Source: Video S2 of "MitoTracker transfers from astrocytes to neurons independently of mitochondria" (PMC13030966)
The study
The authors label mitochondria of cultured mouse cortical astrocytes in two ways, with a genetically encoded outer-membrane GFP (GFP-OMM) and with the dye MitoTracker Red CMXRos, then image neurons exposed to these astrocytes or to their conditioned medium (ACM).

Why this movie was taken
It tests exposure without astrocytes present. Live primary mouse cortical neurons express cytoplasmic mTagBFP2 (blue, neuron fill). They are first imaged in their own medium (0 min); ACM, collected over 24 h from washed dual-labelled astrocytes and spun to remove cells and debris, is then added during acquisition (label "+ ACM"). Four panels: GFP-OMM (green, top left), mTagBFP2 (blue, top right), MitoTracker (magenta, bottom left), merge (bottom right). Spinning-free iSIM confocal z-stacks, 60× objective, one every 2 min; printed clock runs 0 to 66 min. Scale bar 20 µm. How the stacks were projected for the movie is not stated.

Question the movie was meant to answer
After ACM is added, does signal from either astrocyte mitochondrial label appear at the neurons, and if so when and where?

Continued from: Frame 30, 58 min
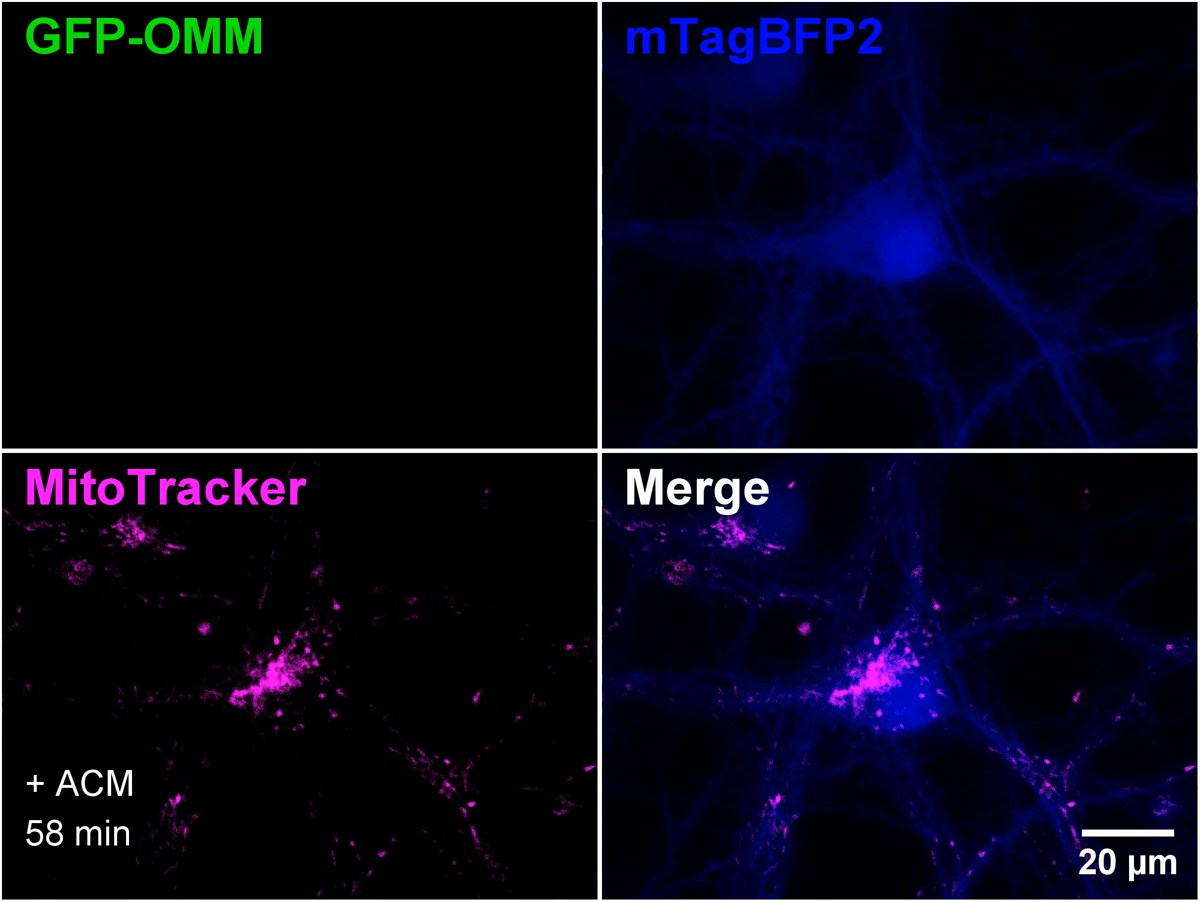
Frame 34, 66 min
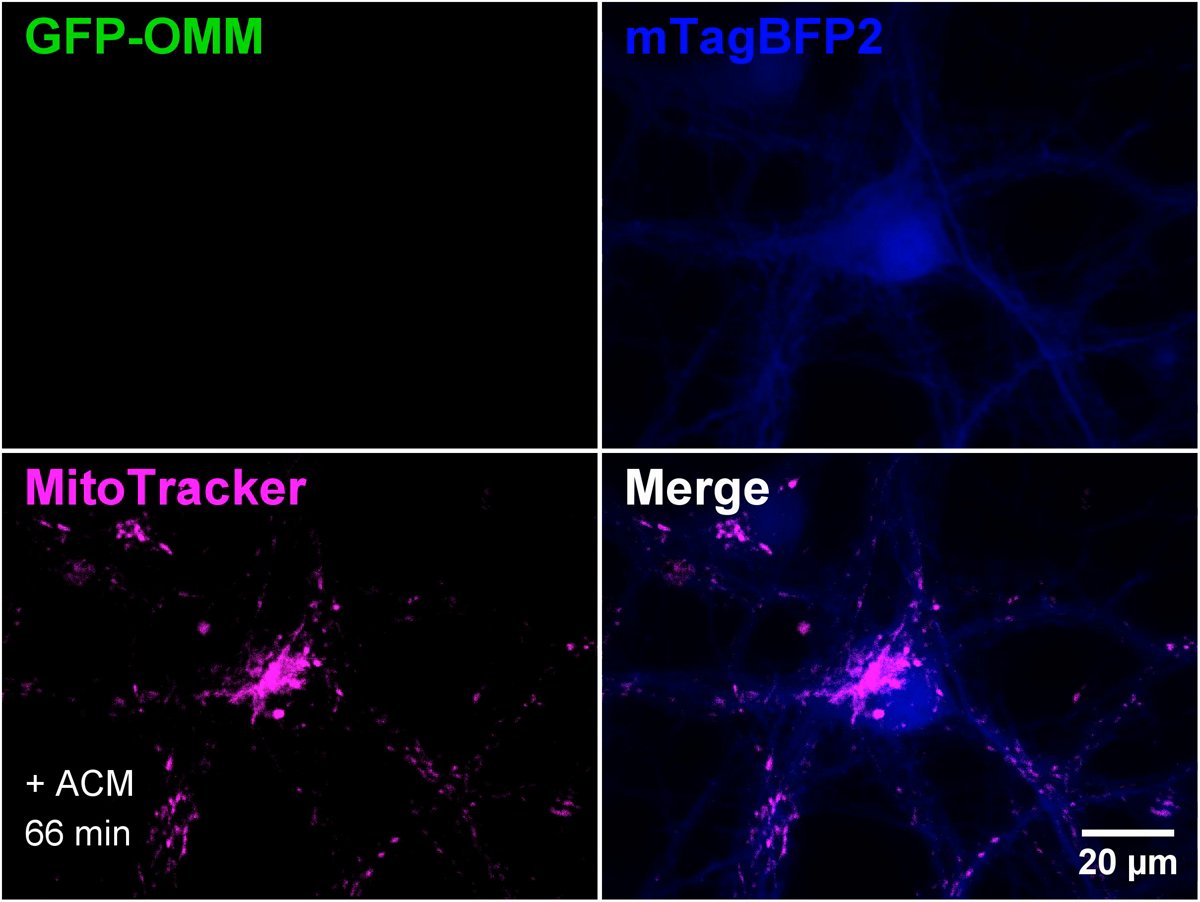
The neuron ends the hour with its own mitochondria apparently loaded with MitoTracker dye, and still with no detectable GFP-OMM. The somatic network keeps its place, gains roughly another third in brightness from 58 to 66 min and spreads slightly, with a line of puncta running into the base of the upper dendrite. It has not visibly plateaued, so dye is probably still being taken up.

The bundle below the soma recovers gradually and then jumps at 66 min, when rods in the left-hand process also strengthen abruptly and mTagBFP2 in the same processes rises slightly. The cluster beside the second soma resolves into bright rods. A rise shared by both signals suggests focus or illumination explains part of these swings, and the recovery argues against a lasting loss of membrane potential in those neurites. The curving dendrite stays faint, so loss or bleaching there remains possible.

The round body beside the probable nucleus, weak at 58 min, brightens again at 60 min in its old place and reaches about 2.5 µm across by 66 min. It may be a swollen mitochondrion, a degradative compartment or a surface particle, but it shows no GFP-OMM.

Overall, gradual labelling of neurites and then soma favours free-dye carryover over organelle transfer. Rare or dim GFP-OMM transfer below detection cannot be excluded. The dendrites remain intact.

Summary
Living cortical neurons keep polarised mitochondria in their soma and neurites, and these can draw in free MitoTracker, a permeant cation. At 0 min the mTagBFP2-filled neuron shows neither astrocyte label. MitoTracker first appears at 4 min, in the first stack after ACM, mainly on two bodies away from the soma. By 18 min faint puncta lie along neurites, and by 28 min dozens of short rods form rows, as neuritic mitochondria do. A granular somatic network emerges at 30-38 min, sparing the probable nucleus, and keeps brightening to 66 min, interrupted only by a field-wide dip at 50 min. Neurite signal fluctuates, dimming by 58 min and partly returning by 66 min. Structures outside the neuron share several of these dips, so focus or illumination probably causes part of them. GFP-OMM stays undetectable throughout. The dendrites remain continuous while mTagBFP2 fades, probably by bleaching. Gradual, in-place labelling of mitochondria-like structures is best explained by unbound dye carried in the ACM loading resident mitochondria, rather than by arrival of astrocyte organelles.

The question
MitoTracker signal appears at the neurons; GFP-OMM does not. The dye is absent at 0-2 min, present at 4 min, over neurites by 18 min, widespread there by 28 min, and in the soma by 38 min, where it is strongest at 66 min. The GFP-OMM panel is black in every frame. The movie therefore answers whether, when and where clearly at its display settings, though placing signal inside the neuron is less certain because the projection is unknown. It answers the mechanism only partly. The authors' companion co-culture movie (Video S1) shows the same pattern with astrocytes present: GFP-OMM is bright but stays in the astrocyte, while MitoTracker fills mitochondria labelled as the neuron's own, clearly by 23-31 min. That shows the label can be seen on astrocytes, but imaging and display settings may differ, and rare or dim transfer remains possible here. In macrophage co-cultures, dye likewise outran mitochondrial GFP, but dye transfer needed cell contact (PMC10917768); labelling here without added astrocytes suggests that contact is not always required.

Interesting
1. Neurites load before the soma: several reach a tenth of their eventual signal at 20-22 min, the somatic network at about 34 min. Thin neurites may load faster through their high surface-to-volume ratio, or focus and display threshold may create the lag. Moderately sure of the order, unsure of the cause. Test: apply known low doses of free dye and quantify full z-stacks under focus lock.

2. Two bodies outside the filled soma light up first and plateau before 28 min. The ragged cluster brightens gradually, as a structure taking up dye would; the compact one is bright in its first stack and could be a stuck particle from the ACM. Sure of the timing, unsure of identity. Test: add viability, membrane and cell-type markers, and compare filtered or particle-depleted ACM.

3. A round body emerges beside the probable nucleus at 32-34 min, before the somatic network is strong. It stays in one place, drops out of view at 48-50 min, returns, and is about 2.5 µm across by 66 min. It might be a swollen mitochondrion, a degradative compartment or a surface particle. Sure of the timing, low confidence in identity. Test: label neuronal mitochondria and lysosomes, resolve depth in z, and vary light dose.

